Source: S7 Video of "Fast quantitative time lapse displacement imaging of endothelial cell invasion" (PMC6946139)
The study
The authors combine light-sheet microscopy (SPIM) with image registration to measure how a collagen gel deforms around angiogenic sprouts in vitro. Human umbilical vein endothelial cells (HUVEC) expressing LifeAct-GFP2 (F-actin) are seeded as a layer on a 1.5 mg/ml collagen I gel containing S1P and 0.2 µm red fluorescent beads, and invade overnight.

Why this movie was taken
To follow sprout shape and matrix deformation together at high time resolution. It shows 3D renderings, not raw fluorescence. Grey surface: segmented cells. Arrows: incremental matrix displacement computed from the beads, comparing each time point with 5 min earlier (so undefined for the first 5 min); colour gives magnitude (bar 0 to 1, no unit printed, probably µm). Left and right are separate crops showing different sprout protrusions. One volume every 10 s for 30 min; printed clock in min:s. Stated crop volumes: left 82 x 95 x 46 µm, right 46 x 60 x 46 µm; no scale bar.

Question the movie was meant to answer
How do sprout shape and the surrounding matrix displacements change over minutes, and how do the two crops compare?

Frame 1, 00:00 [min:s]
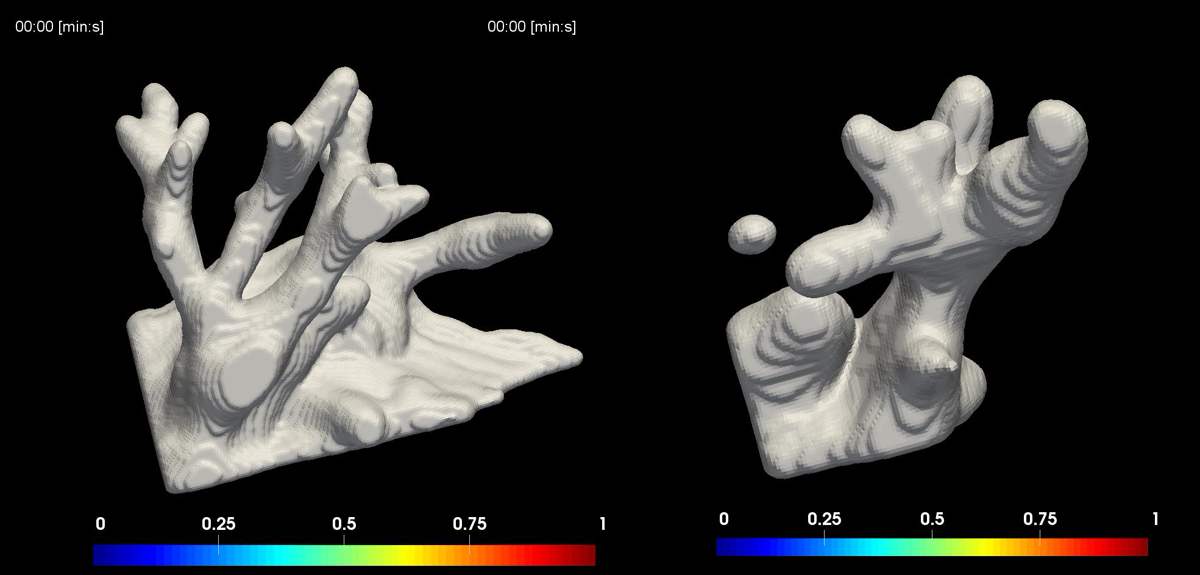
HUVECs here are leaving their layer on top of a collagen I gel and invading it after a night in S1P, a lipid that, in other work, promotes endothelial invasion through G-protein-coupled receptors and Rho-family GTPases. At the front, actin polymerisation extends protrusions between the fibres; integrins grip the collagen, and actomyosin contraction pulls it back toward the cell body. Because the fibres are linked into a network, a pull at one tip should move the embedded beads some distance away, whereas pushing would drive them outward.

The sprouts are already well established. In the left crop several slender processes rise from a broad cellular base, some forking at their ends. In the right crop a stout trunk splays into thick, blunt arms. Such branching suggests cells probing several directions at once, but one time point cannot show which arms are growing or retracting. The small detached body beside the right sprout is probably an actin-rich piece whose thin link was lost in segmentation, which would also miss fine filopodia.

No displacement arrows exist yet because the five-minute reference is missing, so their absence does not mean a resting matrix. Later arrows will report recent changes in matrix deformation; a steadily held pull would read near zero.

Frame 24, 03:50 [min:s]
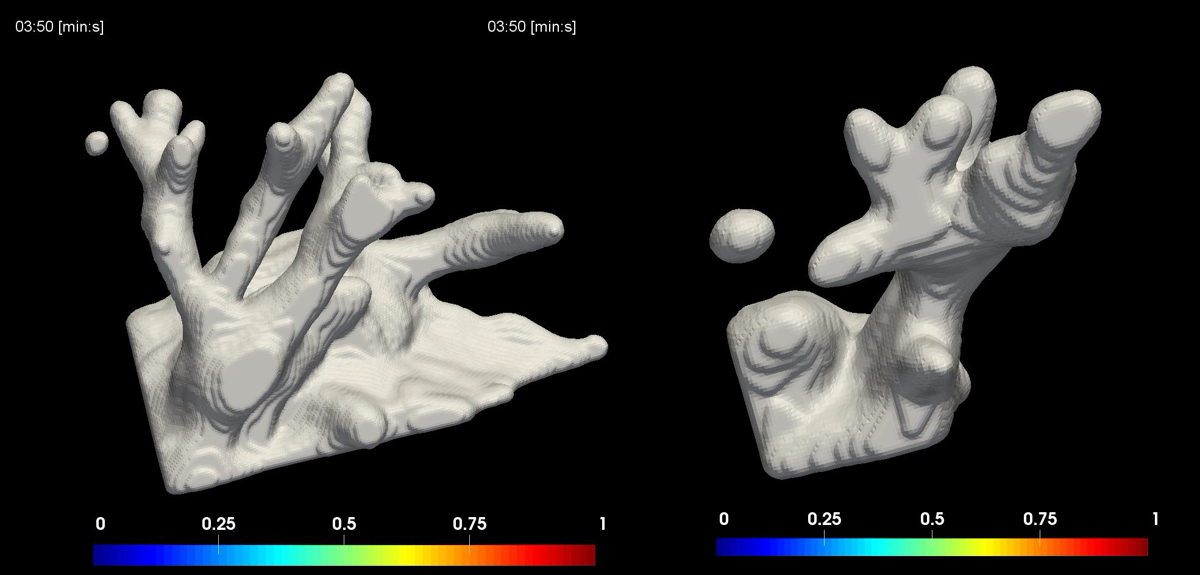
The sprouts are redistributing protrusive activity: some arms lengthen while others withdraw. In the right crop, the low side arm pulls back toward the trunk and thins, mostly in the first two minutes, while the arm on the opposite side creeps outward and one between them rounds into a distinct knob. Lower down, a small lobe on the trunk shrinks and the broad mound beside the trunk flattens, opening a gap between them. In the left crop, the long lateral process advances slightly but steadily, and its neighbours keep their layout. Local actin assembly probably outpaces rearward flow in growing arms, with contraction or actin disassembly winning in the retracting ones.

The detached body beside the right sprout enlarges, and a second appears beside the forked left process around two minutes, then grows. Each could be accumulating actin at a thinly linked tip or, contrary to my earlier preference, a neighbouring cell's protrusion entering the crop. The thin corner of the basal sheet flickers in and out, probably at the segmentation threshold. Matrix arrows remain undefined, so whether the withdrawing arm pulled collagen is unknown.

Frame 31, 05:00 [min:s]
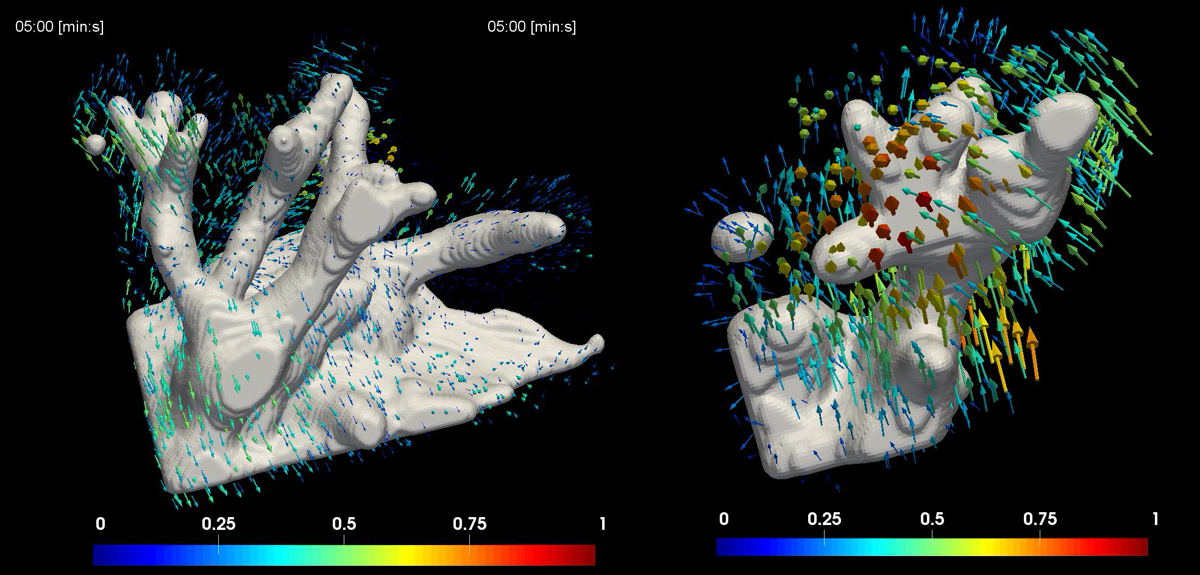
The collagen around the right sprout has moved more than that around the left, probably because the right sprout pulled harder. Its shape barely changed in this interval, but the first arrows sum matrix motion since 00:00, including the earlier withdrawal of the low side arm. Displacement peaks near the top of the scale around the root of that arm and the knob above it, so retraction and contraction there probably loaded the network. Collagen outside the opposite arm moved inward, and collagen beside the trunk moved up toward the head, as expected if actomyosin pulls through integrin adhesions. That arm had crept outward, so a cell can probably extend while pulling.

The pattern is not purely convergent: beyond the upper tips, weaker arrows point away, suggesting some pushing, coupled network motion or residual drift. The strongest arrows lie nearly along the line of sight, so their sense is unclear.

In the left crop, motion is mostly below half scale, somewhat greater near the forked process and base, and weak around the long lateral process. Slow extension there apparently disturbs little matrix.

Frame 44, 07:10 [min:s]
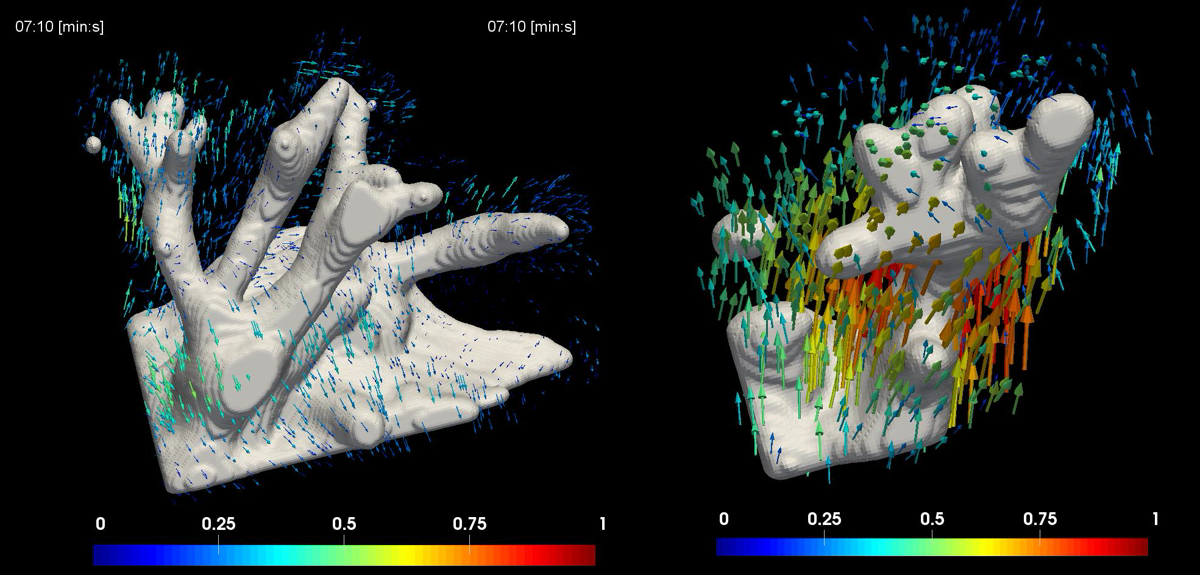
The right sprout is still hauling collagen toward its head, and the strongest motion has shifted from the side arm to the trunk. Matrix beside the trunk now moves up toward the head, near the top of the scale, while motion beyond the opposite arm has weakened. Actomyosin in the trunk or arm roots is probably shortening against adhered fibres. Weak motion at the upper tips and lowest base argues against uniform drift alone.

This comparison starts at 02:10, after most of the low arm's withdrawal, so that retraction is unlikely to be the main driver I suggested; continued contraction without it fits better. Meanwhile the finger above the low arm, present since the start, shortens and broadens, and a rounded lobe emerges beside the opposite arm, consistent with cortical actin being redistributed as tension continues.

The left sprout keeps its architecture, with displacement mostly below half scale. Collagen at its base jumps at 06:00, 06:30 and most strongly at 07:00, to about 0.9, each time for a single ten-second step. Arrows compare positions five minutes apart, so a lasting pull should not vanish in one step; registration noise is the likelier cause.

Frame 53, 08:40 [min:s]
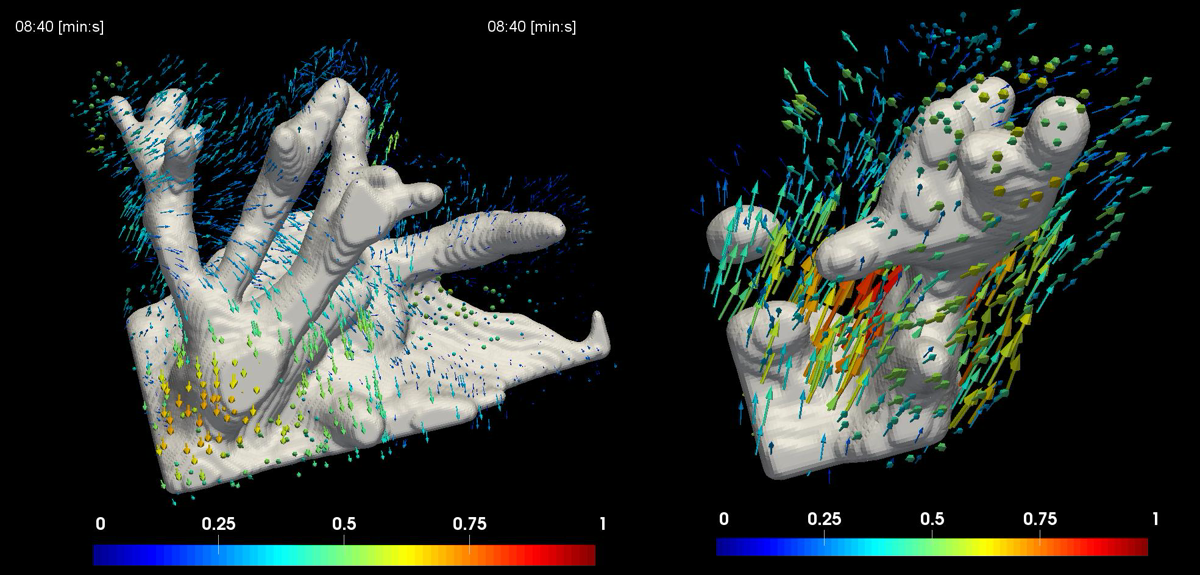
The right sprout is still dragging collagen, but the pull is no longer equal on both sides of the trunk. Matrix on the opposite-arm side has slowed from near the top of the scale to mid-range, while displacement stays highest under the root of the low arm. The arrows now tilt toward the opposite arm rather than straight up. Actomyosin shortening has probably eased on one flank, or the fibres there are nearing a held tension that this measure cannot see.

The finger above the low arm, which had stood there since the start, finishes sinking into the head, leaving a low bump on its face. Its cortex probably contracted as actin disassembled; strong matrix motion there does not rise with its withdrawal.

The left sprout keeps its main branches, although the small rear prong of the forked process shortens. Collagen at its base reads 0.6–0.75 only at 08:40, partly along the viewing axis, having been weak 10 s earlier. Like the one-step jump at 07:00, this is more likely registration error than a tug. The small body beside the forked process shrinks and vanishes, arguing against steady growth.

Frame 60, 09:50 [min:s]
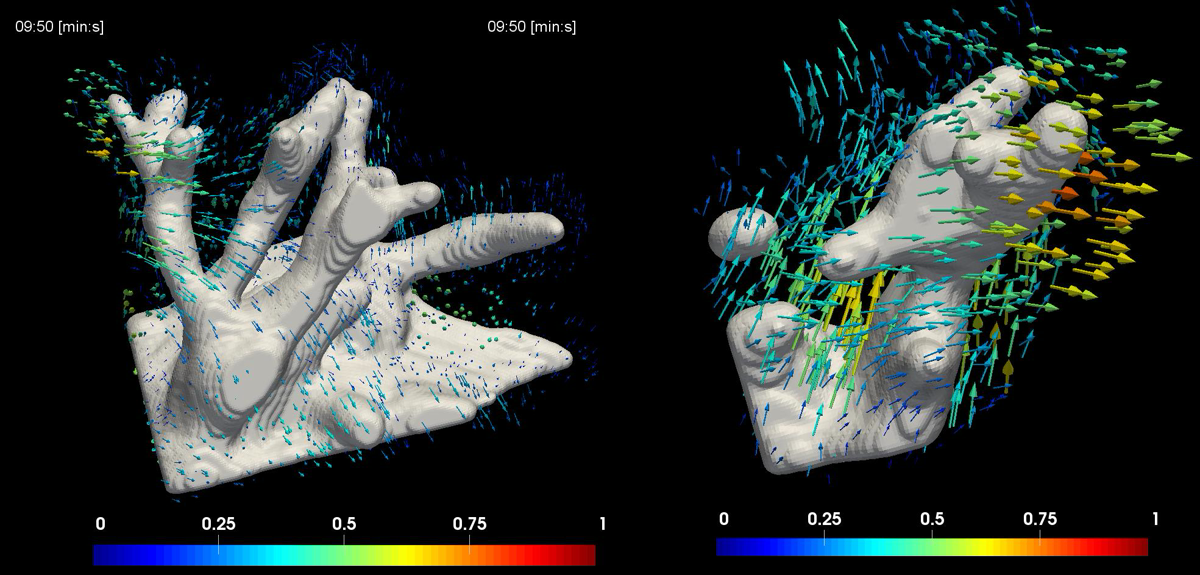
The right sprout's hold on its collagen is changing: motion toward the head weakens while matrix around the opposite arm starts moving outward. Displacement under the root of the low arm stays near 0.75 or above until 09:40, then drops to about 0.6 by 09:50. Arrows beyond the opposite arm swing sideways, away from the head, first for a moment at 08:50 and then to 0.7–0.8 at 09:50. That arm draws back slightly rather than lengthening, so a protrusive push is unlikely. Collagen it had earlier drawn inward may be recoiling as actomyosin relaxes or adhesions slip; in other endothelial sprouts, beads move away from a retracting protrusion in this way (PMC4763258). Registration error is a serious alternative, since the left crop's forked tips show stronger sideways motion at the same times. The low bump left on the face of the head shrinks and swells from step to step, so its withdrawal is not settled.

The left sprout keeps its main branches. Strong motion at its base disappears, returns for one step at 09:00 and is gone by 09:10, again more like noise than a tug.

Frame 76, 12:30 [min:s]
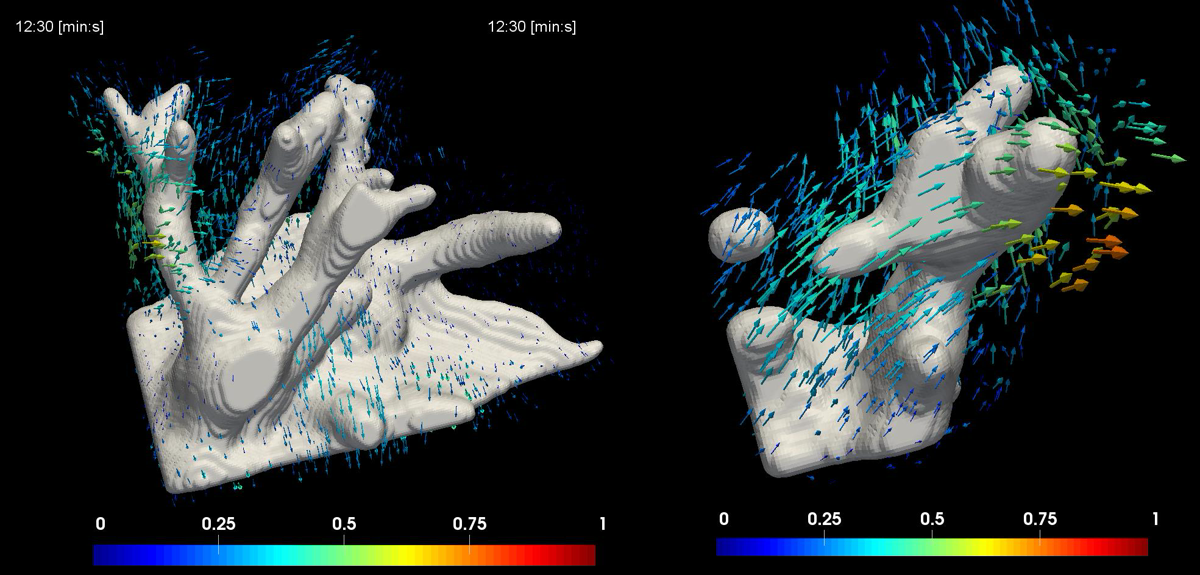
The right sprout has relaxed its pull toward the head, while collagen beyond the opposite arm stays displaced outward. Under the low arm's root, displacement falls from about 0.6 to 0.35–0.4, so actomyosin shortening there has probably eased or reached a steady hold. The outward signal swings between about 0.4 and 0.9 but persists, making a one-frame registration error less likely; because each arrow spans five minutes, one early slip could still account for it. The opposite arm draws back slightly meanwhile, which suits release of collagen better than pushing. Matrix beside the low arm now shifts toward the opposite arm too, however, and this shared direction could reflect a pull from an unseen neighbour, or residual drift.

The opposite arm's separate lobes merge into one blunt end, and the bump on the face of the head swells again before disappearing by 12:00, probably as cortical actin redistributes.

In the left crop, the small rear prong of the forked process shortens out of view behind the front one, while stronger matrix motion moves from its tips to its stalk, briefly reaching about 0.8. The slanted middle process starts to shorten as the one behind it rises and divides into two lobes. The basal sheet's corner spreads only at 10:10 and 12:30 and for single steps, with little matrix motion, so real spreading is unlikely.

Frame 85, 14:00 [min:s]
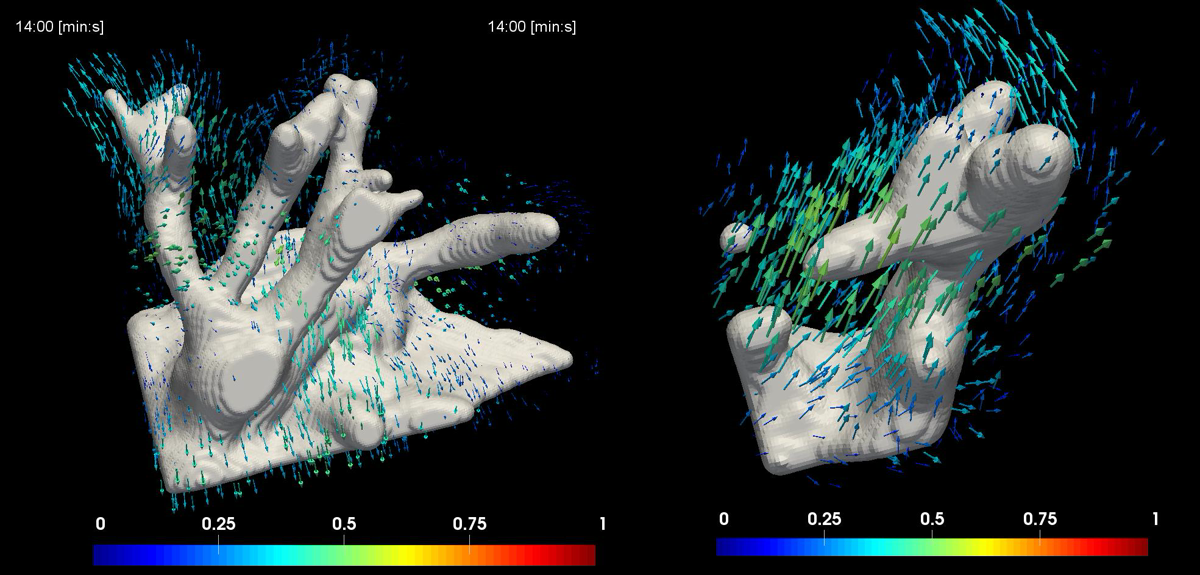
The right sprout has resumed pulling collagen toward its head, so the relaxation I described at 12:30 was only a lull. Around the low arm, displacement rises from about 0.35–0.4 to 0.5–0.6 by 13:00 and stays near 0.5, while that arm becomes slimmer and extends slightly away from the trunk. Collagen beside it moves the other way, toward the head, so the arm is probably lengthening by actin assembly while actomyosin still hauls adhered fibres inward.

Beyond the opposite arm, the outward signal lasts to about 13:20, then fades to roughly 0.3. A single lasting slip at 09:40 should have stayed visible until about 14:40, so the collagen has probably moved partly back. The upper arm shortens slightly while collagen beyond its tip moves away from it. This could be recoil after loosened grip, but arrows across much of the crop now point the same way, so drift is possible. The detached body shrinks.

In the left crop, the slanted middle process keeps shortening as the one behind it extends upward. The sheet corner's extension reverses within 10 s, and strong arrows there vanish equally fast, so neither is likely to be real. A milder downward motion around the base persists, possibly a modest pull toward the cell layer.

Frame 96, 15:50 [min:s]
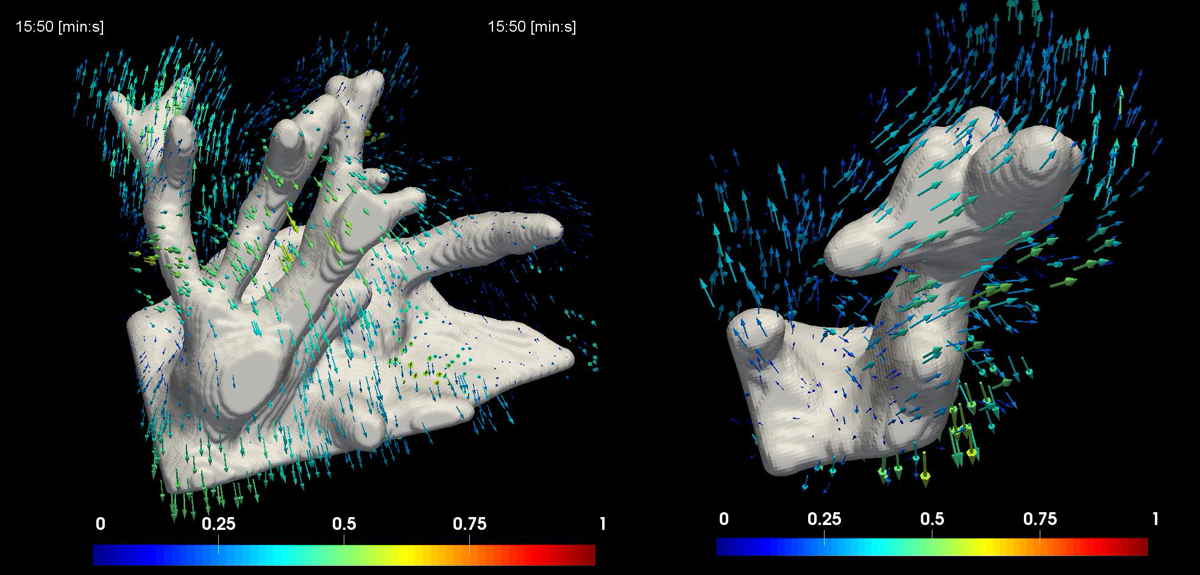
The right sprout is withdrawing two arms as its renewed pull fades. The upper arm sinks into a rounded shoulder, mostly by 15:00, and the low arm shortens and grows blunter. Collagen around the low arm slows from 0.5–0.6 to roughly 0.25, with arrows at its outer side finally pointing away from the tip. Actin disassembly and loosened adhesions probably let these arms shorten without dragging much matrix. The opposite arm edges outward, and collagen beside it moves the same way at 0.4–0.6, so pushing is now more plausible there. The detached body vanishes.

From 14:40, collagen beside the trunk base moves down, reaching 0.5–0.65, while matrix above the head moves up. Such opposed motion weakens the uniform drift I suggested at 14:00. The left sprout shows a similar split: downward motion at its base holds at 0.4–0.6, while matrix at the forked tips moves upward. A jump to about 0.9 at 15:20 lasts one step and is probably noise. The cell layer may be pulling on the base, but a shared gel stretch or registration distortion could do this too. In the left crop, the rear central process meanwhile lengthens one of its two tips while the slanted process in front of it keeps shortening.

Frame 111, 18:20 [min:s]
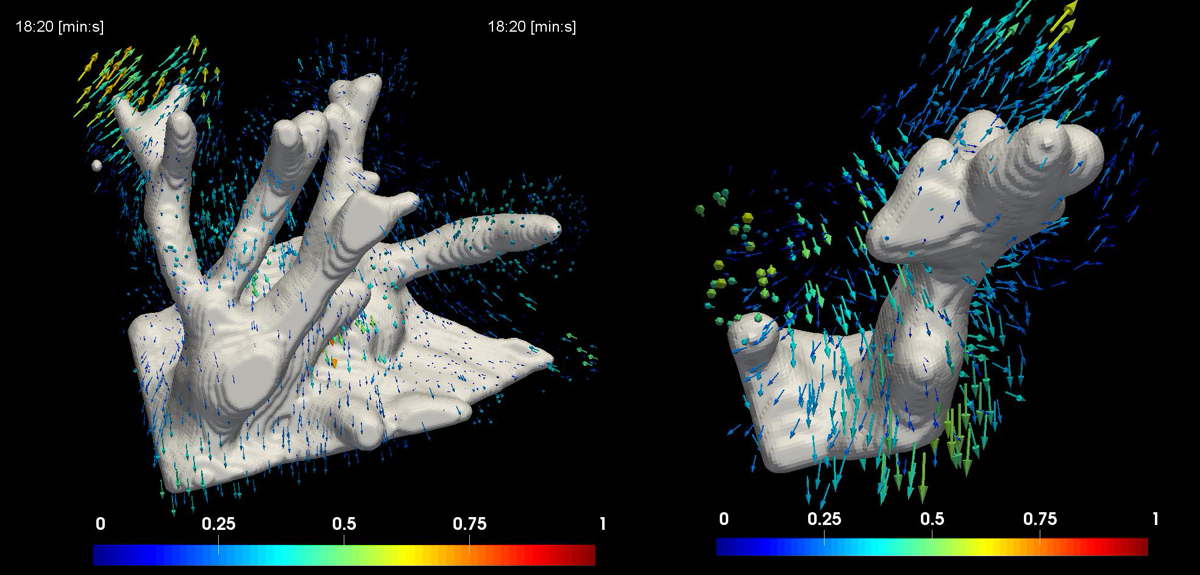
The right sprout is shifting its mass from the low arm to the opposite side, while its hold on the collagen below the head changes. The low arm withdraws steadily into a blunt shoulder, and a lobe behind the opposite arm swells outward, probably as actin disassembles at one and assembles at the other. Collagen beside that growing lobe slows to about 0.25 or less, so the push I favoured at 15:50 is now less likely.

Beside the trunk, collagen that had been moving up or sideways now moves down, about 0.35–0.5, joining stronger downward motion at the base. This may be elastic recoil of fibres earlier hauled up, or a pull from the cell layer. Because the left sprout's basal motion fades meanwhile, a shared gel stretch explains it less well. Widespread line-of-sight motion at 16:40–17:00 largely passes by 17:30, flares once more in the left crop at 17:40, and is probably registration noise.

The left sprout is also remodelling: its slanted middle process has shortened markedly since the start, exposing a rounded lobe on the side of the process behind it. Motion at its forked tips jumps to 0.6–0.7 only at 18:20, so a real pull is unproven.

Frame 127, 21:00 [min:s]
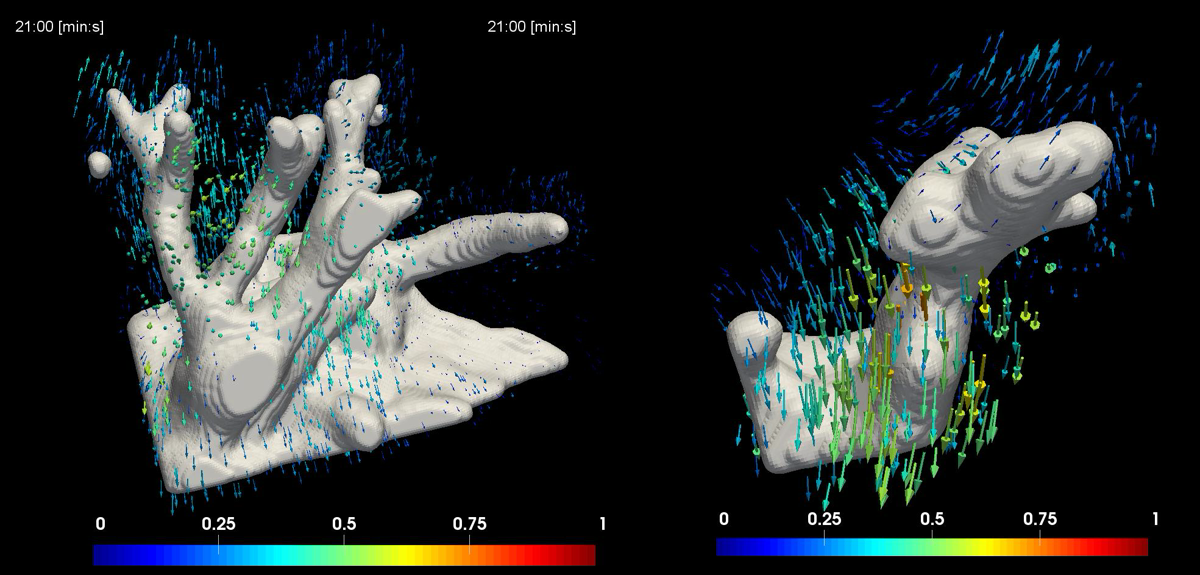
The right sprout has given up its low arm, and collagen below its head moves back down faster. The arm rounds into the head as the opposite side's lobes merge into one longer, blunt arm. A small prong appears beneath that arm around 20:20 and lengthens by 21:00, probably as actin assembly shifts there; matrix above the head moves outward only weakly.

Downward motion beside the trunk rises from about 0.35–0.5 to 0.5–0.8. It peaks near 0.85 just under the withdrawn arm at 20:10 and is still about 0.75 there at 21:00. A pull from the cell layer should be strongest near the base, so this favours recoil of fibres hauled up earlier, as adhesions release or actomyosin relaxes; in other endothelial sprouts, collagen returns toward its original position beside retracting protrusions (PMC4763258). A contracting trunk remains possible.

In the left sprout, the strong forked-tip motion fades within 30 s, so it was probably noise. The detached body beside that process has returned and grows steadily, and another appears beside the forking rear process around 20:20. Both suggest real protrusions, connected out of view or from a neighbouring cell.

